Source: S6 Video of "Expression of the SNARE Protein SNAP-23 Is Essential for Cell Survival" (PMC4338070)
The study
The authors made mice in which SNAP-23, a protein of membrane fusion and exocytosis, can be deleted by Cre recombinase, and examined what deletion does in lymphocytes and in cultured mouse embryonic fibroblasts (MEFs).

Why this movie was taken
It is one of two movies of the control condition, SNAP-23 fl/+ MEFs (one normal SNAP-23 allele besides the floxed transgene) infected with retrovirus expressing Cre together with GFP. Companion movies show SNAP-23 fl/- MEFs, infected or mock-infected. The caption calls this line 75.2, but a figure legend lists 75.2 as fl/-, so the clone label is uncertain. Green is GFP, marking infected cells; grey is differential interference contrast, which also shows GFP-negative cells. Single confocal field, 20x, 1 µm optical slice, 0.44 µm per pixel (about 450 µm across if uncropped). Filming began 4 days after infection, at 37°C. Stated timing is every 30 min for 30 h, but the file's 139 frames do not fit this, so the frame interval is uncertain.

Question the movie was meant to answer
How do the shape, number and condition of GFP-positive control cells behave over the recording?

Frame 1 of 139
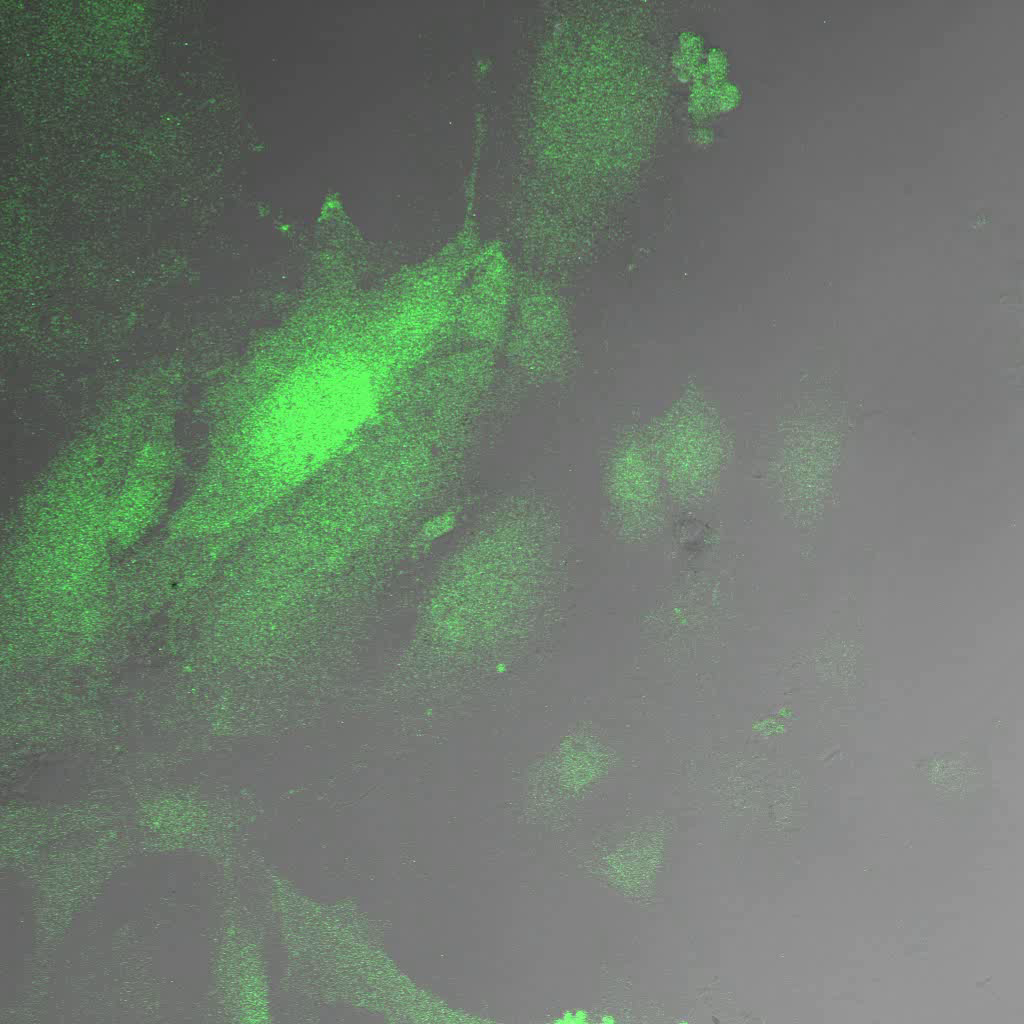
These mouse embryonic fibroblasts depend on membrane fusion to maintain their surface. SNAP-23 contributes two helices to the SNARE bundle that, with a plasma-membrane syntaxin and a vesicle VAMP, pulls exocytic vesicles into the membrane, delivering lipid, receptors and secreted matrix. The retrovirus brings in Cre, which should excise the floxed SNAP-23 copy, and GFP, which reports infection rather than SNAP-23 loss. Because a normal allele remains, these cells should keep making SNAP-23, so the movie tests whether infection, Cre and imaging are tolerated by themselves.

Four days after infection, most GFP-positive cells are attached and well spread, as broad sheets or spindles with tapering processes, which implies working adhesions and cytoskeleton. The brightest cell is elongated and polarised, with a pointed projection and, near one end, a very thin strand, perhaps a retraction fibre. Its GFP fills the cell body and peaks centrally, where the cell is probably thickest around the nucleus. Neighbours differ widely in GFP, probably through provirus copy number and integration site, although the thin optical slice also dims cells lying off focus. A cluster of small, rounded GFP-positive bodies beside one spread cell resembles blebs of a dying cell, so some death may precede filming. Motility and division cannot yet be judged.

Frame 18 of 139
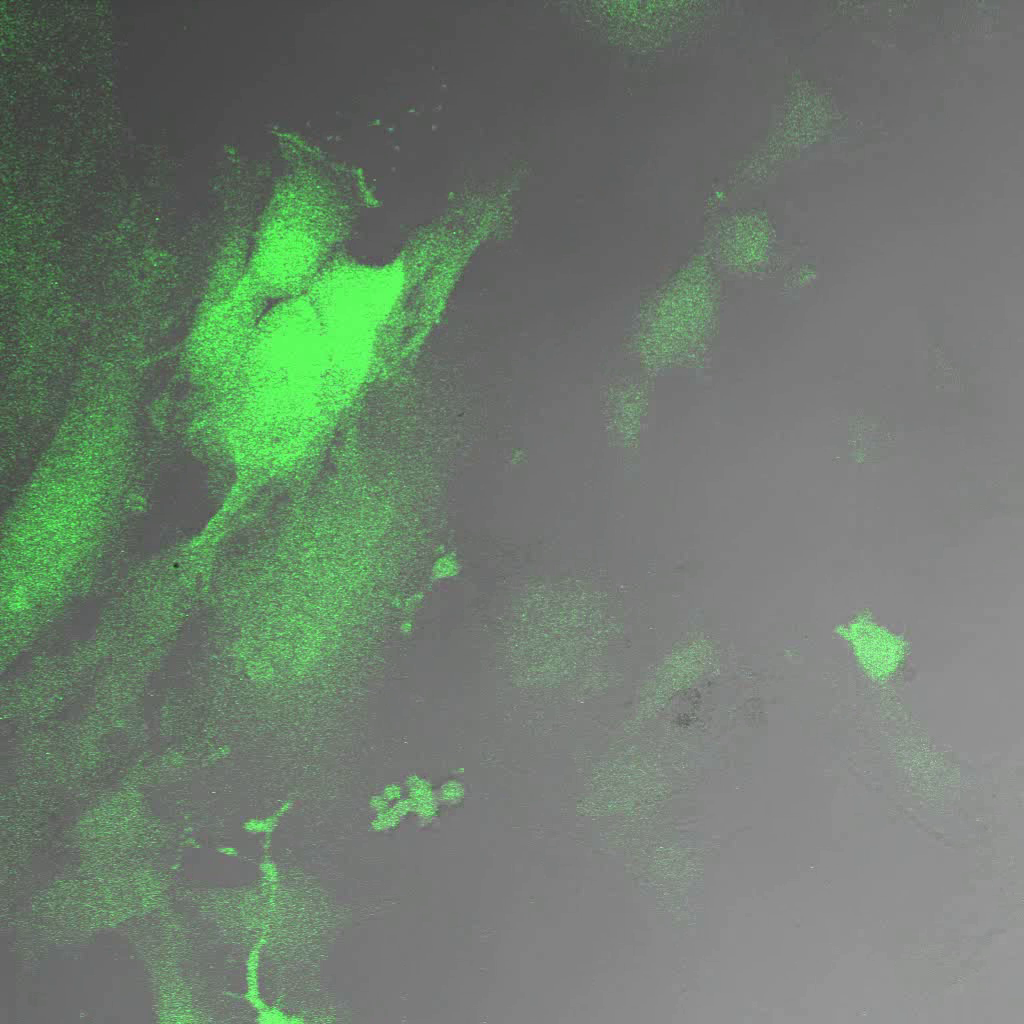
These fibroblasts are dividing as well as moving, so four days of Cre and GFP expression have not stopped their cell cycle. The clearest case is a small cell beyond the large sheets: it rounds at frame 10, narrows to an hourglass at frame 11, as a contractile actomyosin ring would make it, and spread cells occupy its place at frame 12. A second small sphere beside it turns ragged and respreads over the same frames. Other small cells there round, bleb and flatten within a few frames, but overlap hides how many daughters each gives.

The brightest fibroblast probably follows. It stays broad until frame 13, contracts by frame 15 into a smooth, lens-shaped body tethered by thin retraction fibres, then becomes three lobes parted by clefts at frame 16. The upper lobe draws away as a separate body while the other two stay pressed together. Three lobes from one rounded cell suggest a multipolar division, though a dimmer neighbour has crowded in and blebbing could mimic a lobe. Its brightening probably reflects thicker cytoplasm in the optical slice more than new GFP.

The large sheet-like cells stay nearly in place. A compact cell with a trailing process rounds at frame 17 and is a cluster of round GFP-positive bodies at frame 18, which could be the blebbing of cytokinesis or apoptotic fragmentation.

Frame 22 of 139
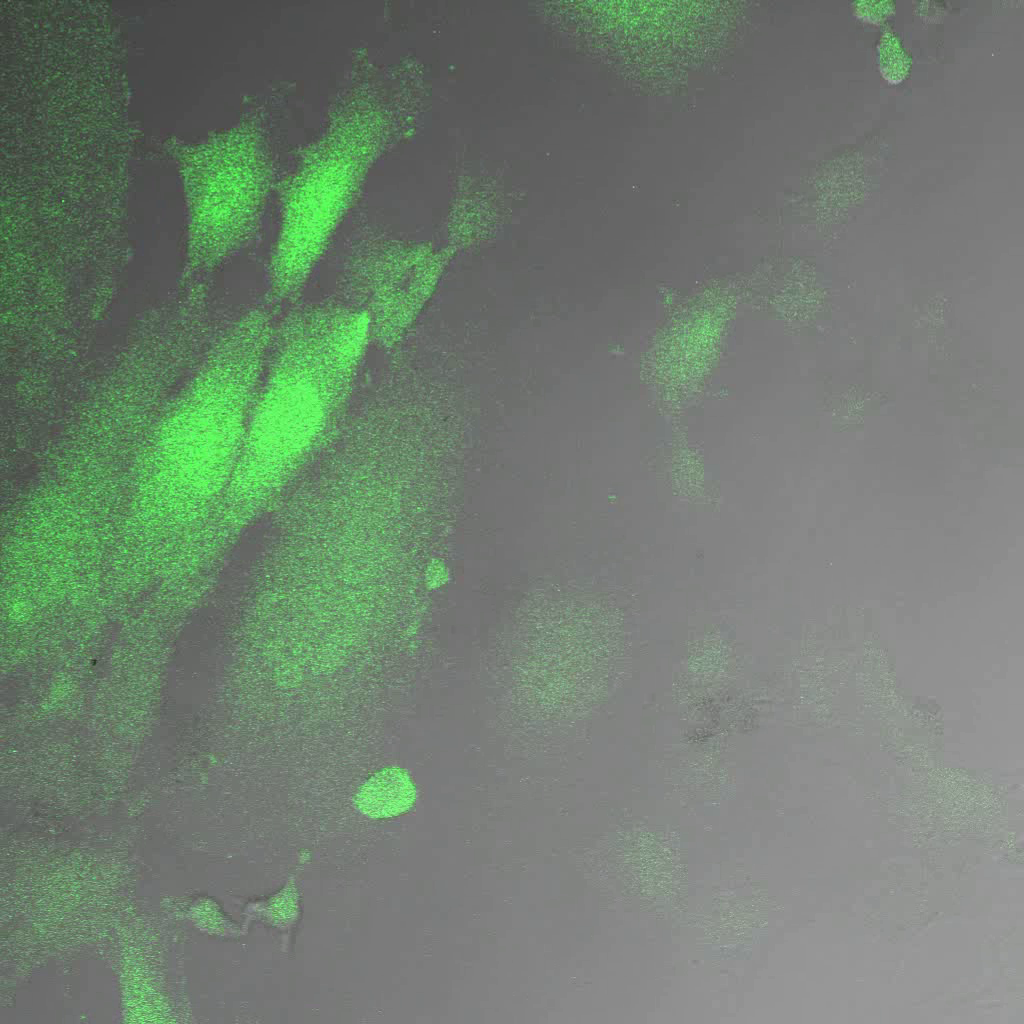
The lobed mass resolves into two similarly bright, similarly sized fibroblasts lying side by side, first parted by a narrow straight cleft and then flattening and elongating together. The lobe that had drawn away stands above them as a third, equally bright cell, with the dimmer neighbour now alongside it as the upper pair. One rounded cell thus seems to have given three, as a multipolar division would, although a cell hidden beneath it cannot be excluded. The upper pair draws out thin tethers as it pulls away. Respreading needs renewed adhesions and added surface membrane, so the machinery for both appears to work here.

The cluster of round bodies gathers into one smooth, rounded cell, so it was probably a living cell that blebbed and then retracted its blebs. With no second daughter beside it, a failed division is possible. Nearby, a long beaded process shortens and disappears, while a dim spread cell compacts and ends as two small bodies joined by a thread, either one stretched cell or two. No cell is clearly dying in this interval.

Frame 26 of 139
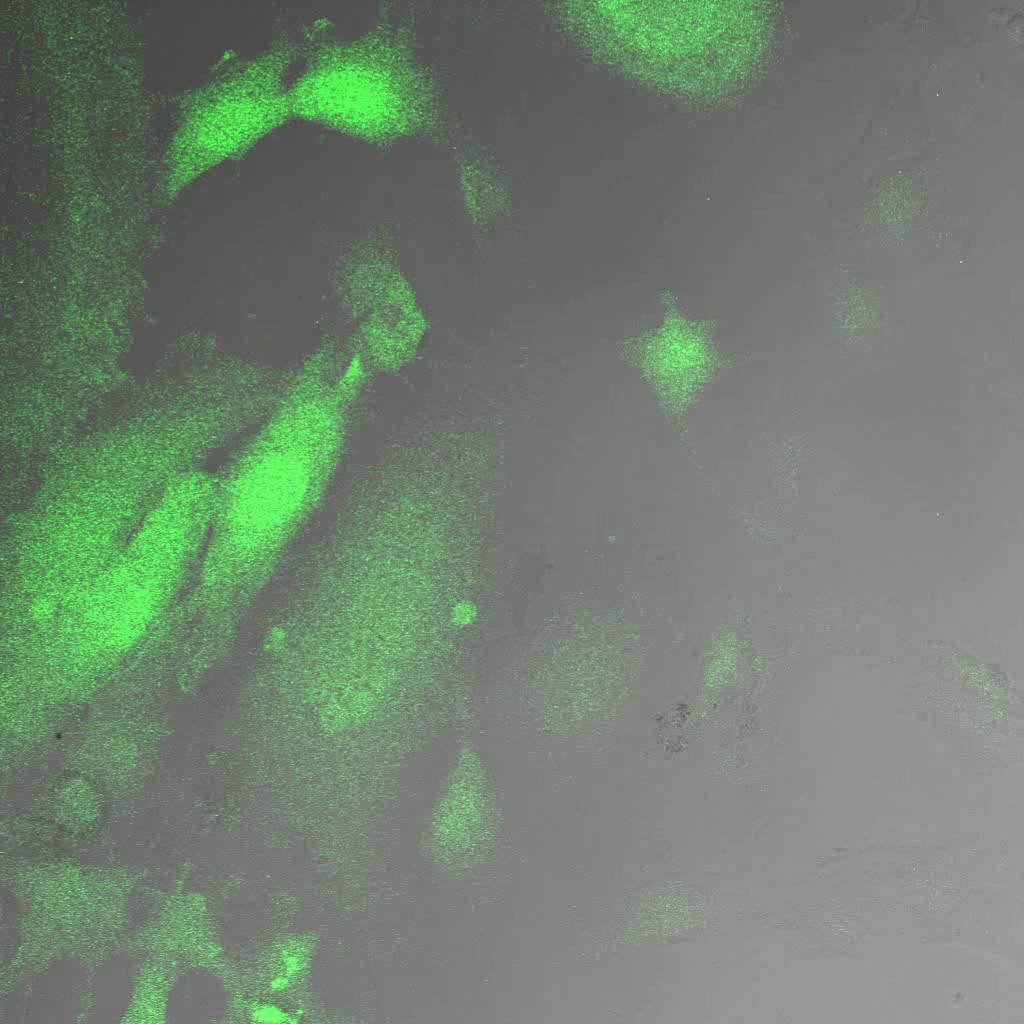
These fibroblasts are migrating apart and turning over their attachments, so the control cells remain mobile as well as attached. The upper pair keeps thin trailing tails on the cells below until the tails let go. Both cells then shorten, turn and advance in the opposite direction from their neighbours, opening a cell-free gap and ending in contact with each other. Tail release probably combines myosin contraction with adhesion disassembly; collision repulsion could contribute.

The likely sisters also part: one slides along the broad sheet while the other elongates, its narrow tip still touching a dimmer cell.

The rounded, previously blebbed cell extends processes and flattens into a dim teardrop, which supports its being alive and rules out terminal fragmentation so far. The two thread-joined bodies are probably separate cells, since two spread cells now occupy that place. Very bright small bodies lie on or beside one of them; they could be blebs or debris, so local death remains possible.

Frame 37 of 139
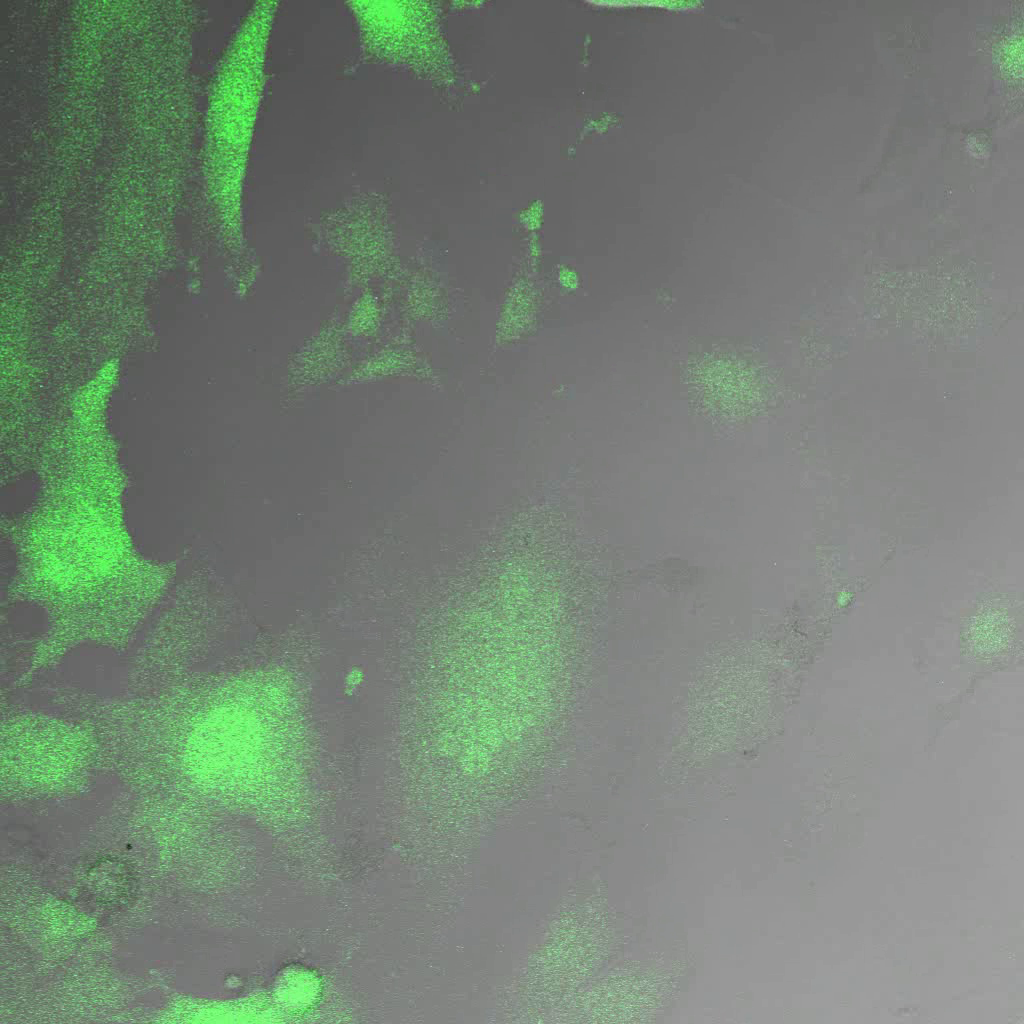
One small fibroblast passes through a complete round-and-respread cycle. The star-shaped cell pulls in its processes, becomes a smooth sphere, briefly appears as a chain of about four rounded lobes, condenses into a short rod, then flattens into a dim oval. Mitotic rounding with blebbing at the poles during cytokinesis could produce this, but only one spread cell is clear afterward. Non-mitotic blebbing or a failed division therefore remains possible. Respreading argues against apoptotic fragmentation.

A compact, ring-like group of dim cells beside it opens out. A smooth sphere appears inside a crescent-shaped neighbour at frame 30, turns lobed by the next frame, and about five small cells lie apart by frame 36, so at least one of the group probably divided.

Elsewhere, adhesions release. The brighter likely sister gradually withdraws its long tip and broadens into a polygonal cell. The large sheet beside it first extends, then quickly contracts to a scalloped, concave edge, as expected when myosin tension pulls between remaining adhesions. The disc-like cell at the top edge likewise contracts onto branching tethers, leaving GFP-positive remnants as it exits the field; its fate is open. The upper pair separates. Near the bottom, another bright cell has rounded up; its fate is also open.

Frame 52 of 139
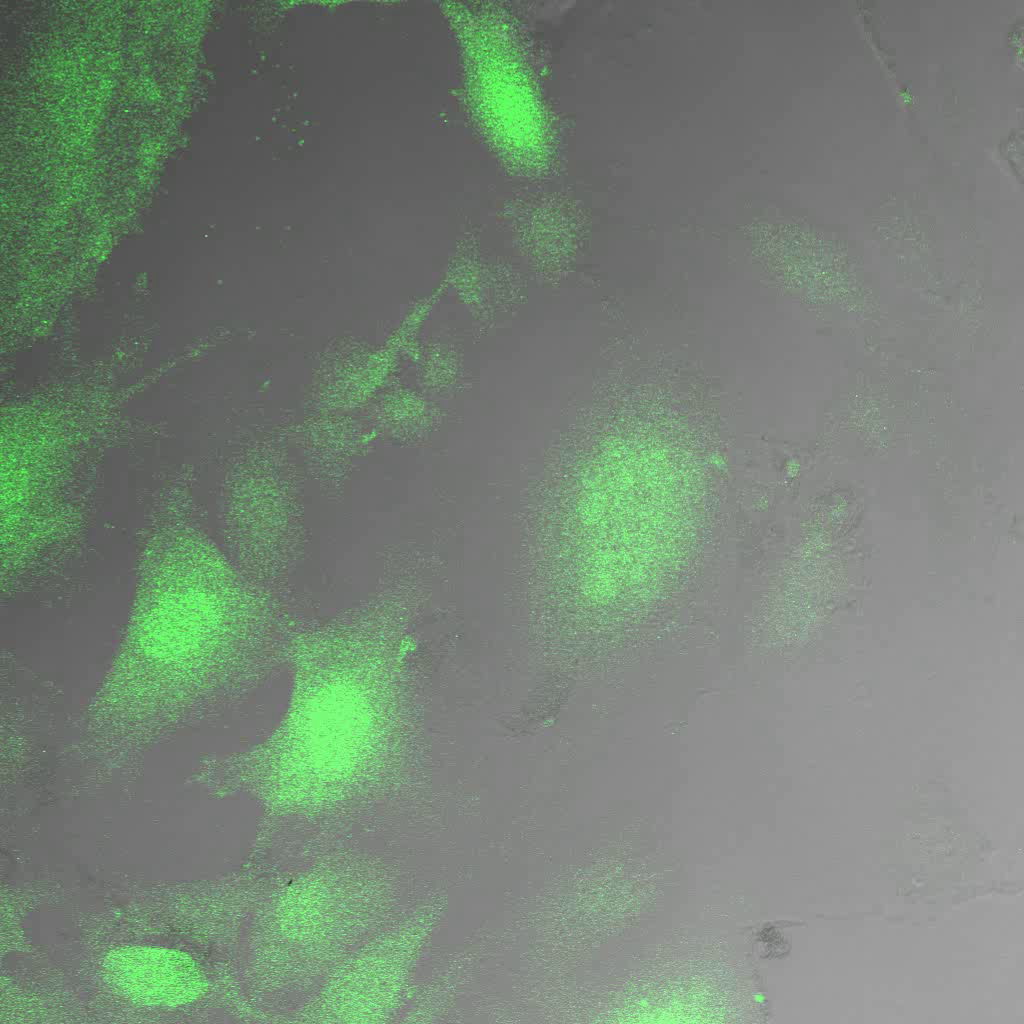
The scalloped, sheet-like fibroblast gives strong evidence for division in these controls. It quickly retracts into a smooth sphere by frame 39, is two ragged, blebbing bodies one frame later, and by frame 42 two GFP-positive cells of similar brightness occupy its place, their adjoining edges parted by a narrow cleft. The furrow falls between frames, but one cell becoming two favours mitosis. Both probable daughters respread more slowly: one sends a long process toward the small-cell group, while the other flattens into a tapered cell with a bright central, probably nuclear, region. The earlier scalloping may have begun mitotic retraction.

Death also appears. At the upper edge, where the disc-like cell exited, a large blebbing cluster breaks into scattered bodies. Near the right edge, another cell rounds into a smooth sphere about 30 µm across at frame 47; one frame later its GFP is gone and a faint, GFP-free round body lies nearby and turns granular. Sudden loss of cytosolic GFP suggests that its membrane ruptured, unless the sphere drifted away.

The large central cell stays spread but shows a lobed GFP-rich centre, perhaps a multilobed nucleus or several nuclei, possibly from an earlier failed division.

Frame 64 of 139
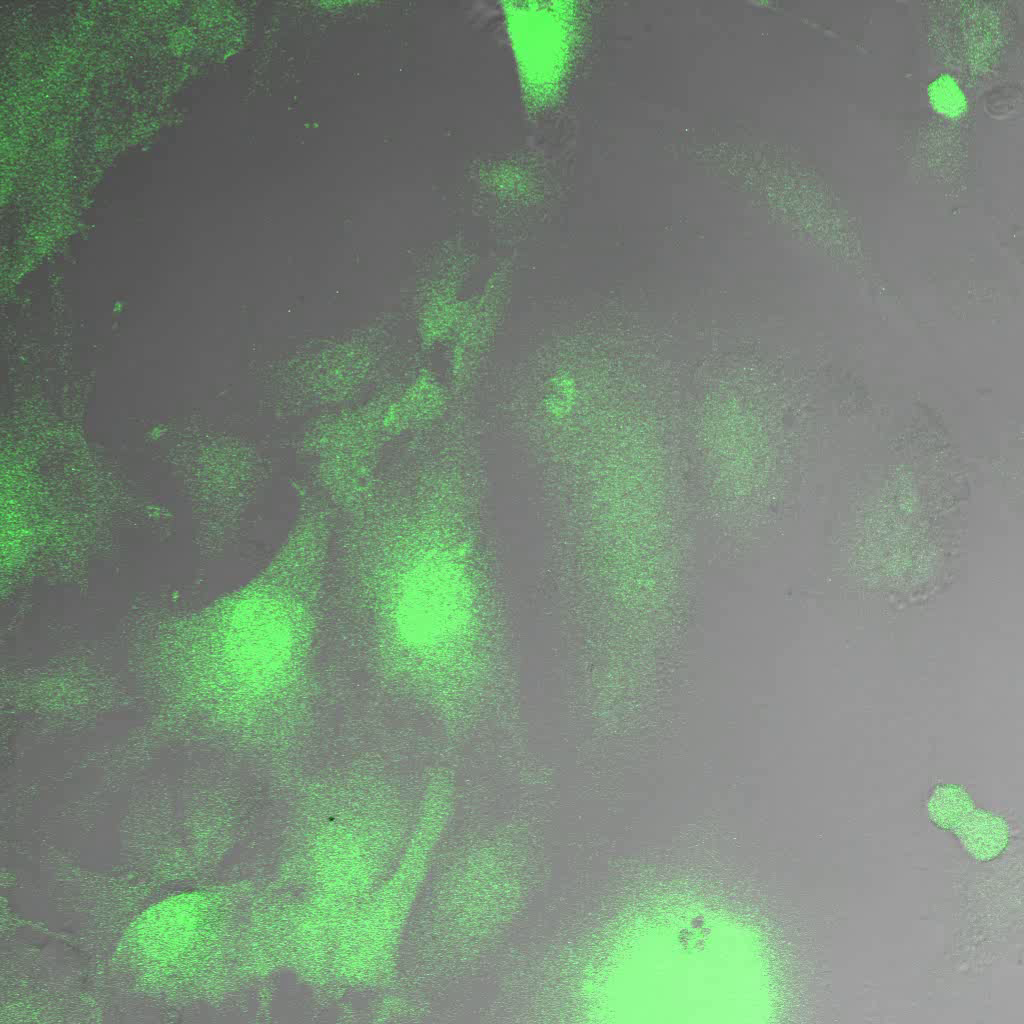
The large central fibroblast enters division, but apparently not a simple two-way one. It withdraws its sheet to pointed tethers, rounds up, becomes ragged with blebs at frame 59, then appears as about four unequal lobes parted by branching clefts. The lobes quickly respread as one long, dim sheet and at least one separate oval cell. Its lobed centre beforehand fits an earlier failed cytokinesis: a polyploid cell with extra centrosomes can build a multipolar spindle and cut several furrows, some of which regress. The long sheet may therefore be rejoined lobes, though spindles and chromosomes are unseen, and blebbing could mimic some lobes.

Near the right edge, a smooth GFP-positive cell now forms a dumbbell with a narrow waist, another direct sign of a cytokinetic furrow.

A small cell below the bright upper one instead appears to die. It rounds, sheds blebs and stays spherical from frame 58 to 62 without dividing; its GFP then falls by more than half and is gone at frame 64, leaving a round, GFP-free body. Cytosolic GFP should escape once the plasma membrane fails, as macromolecules do when apoptotic cells turn necrotic (PMC8720079).

Near the bottom, the saturated cell stays broad and shows small GFP-excluding profiles, perhaps vacuoles or overlying debris. Control cells thus still divide, though some may be polyploid and some die.

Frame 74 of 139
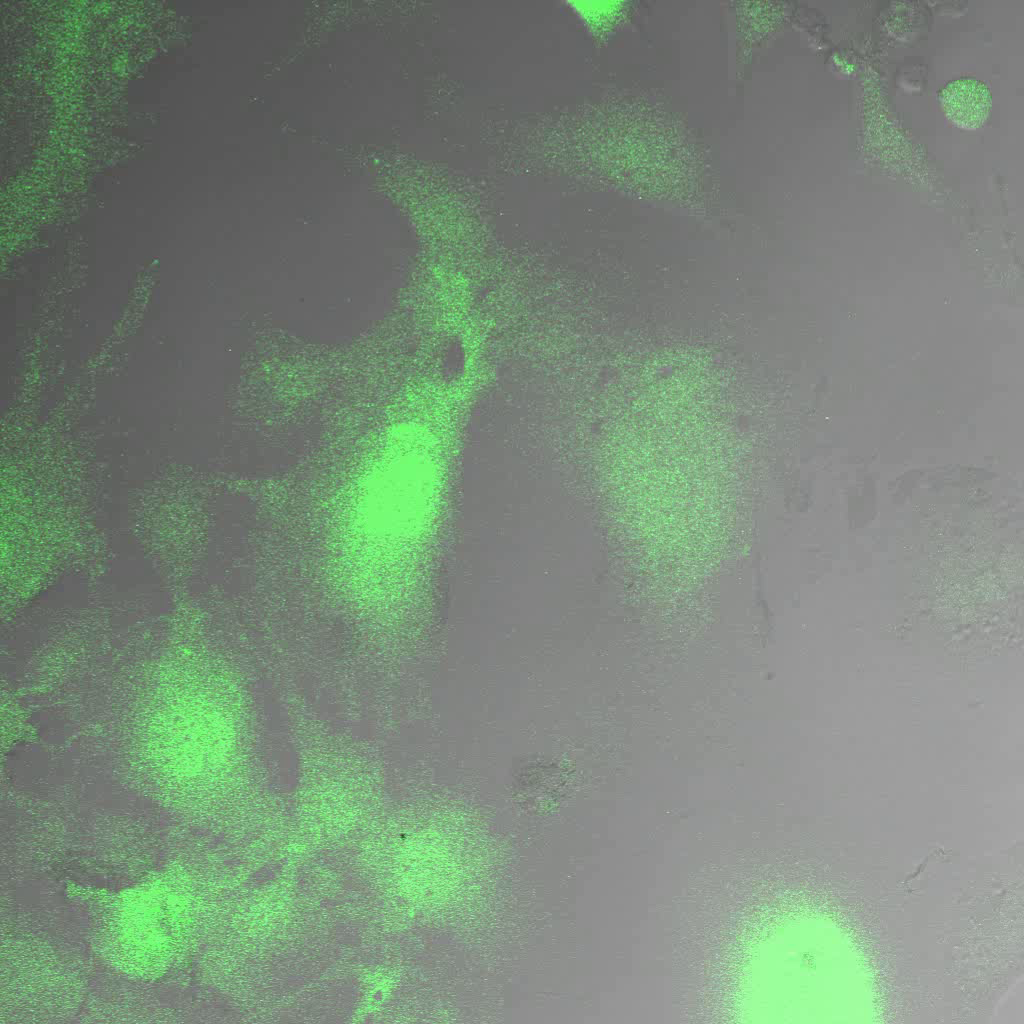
The central fibroblast's division now looks even less complete: the oval cell beside its long sheet quickly ceases to be distinct, and one triangular, then shorter, rounded sheet remains. Regression of an incomplete furrow would explain this, though overlap or migration could hide a separate daughter. The dumbbell cell may have failed too: one frame later a single attached oval with processes lies there, and it rounds again while leaving at the right edge. A sister lost from view cannot be excluded.

Two cells probably die. In the lower group, a dim oval cell contracts to a sphere at frame 68 and loses its GFP within one frame, leaving a granular, GFP-free body that drifts away, as expected if its membrane ruptured. Near the upper right, a small bright cell blebs and recompacts, then shrinks within one frame to a fragment about a third of its area among GFP-free round bodies. The larger, dimmer sphere that arrives beside it is therefore probably another cell.

The two bright fibroblasts beside the central one move apart. One drops its tapered upper process and becomes polygonal lower down; the other later elongates toward the small-cell group and touches it. Both keep turning over adhesions, probably by protruding in front while myosin retracts the rear.

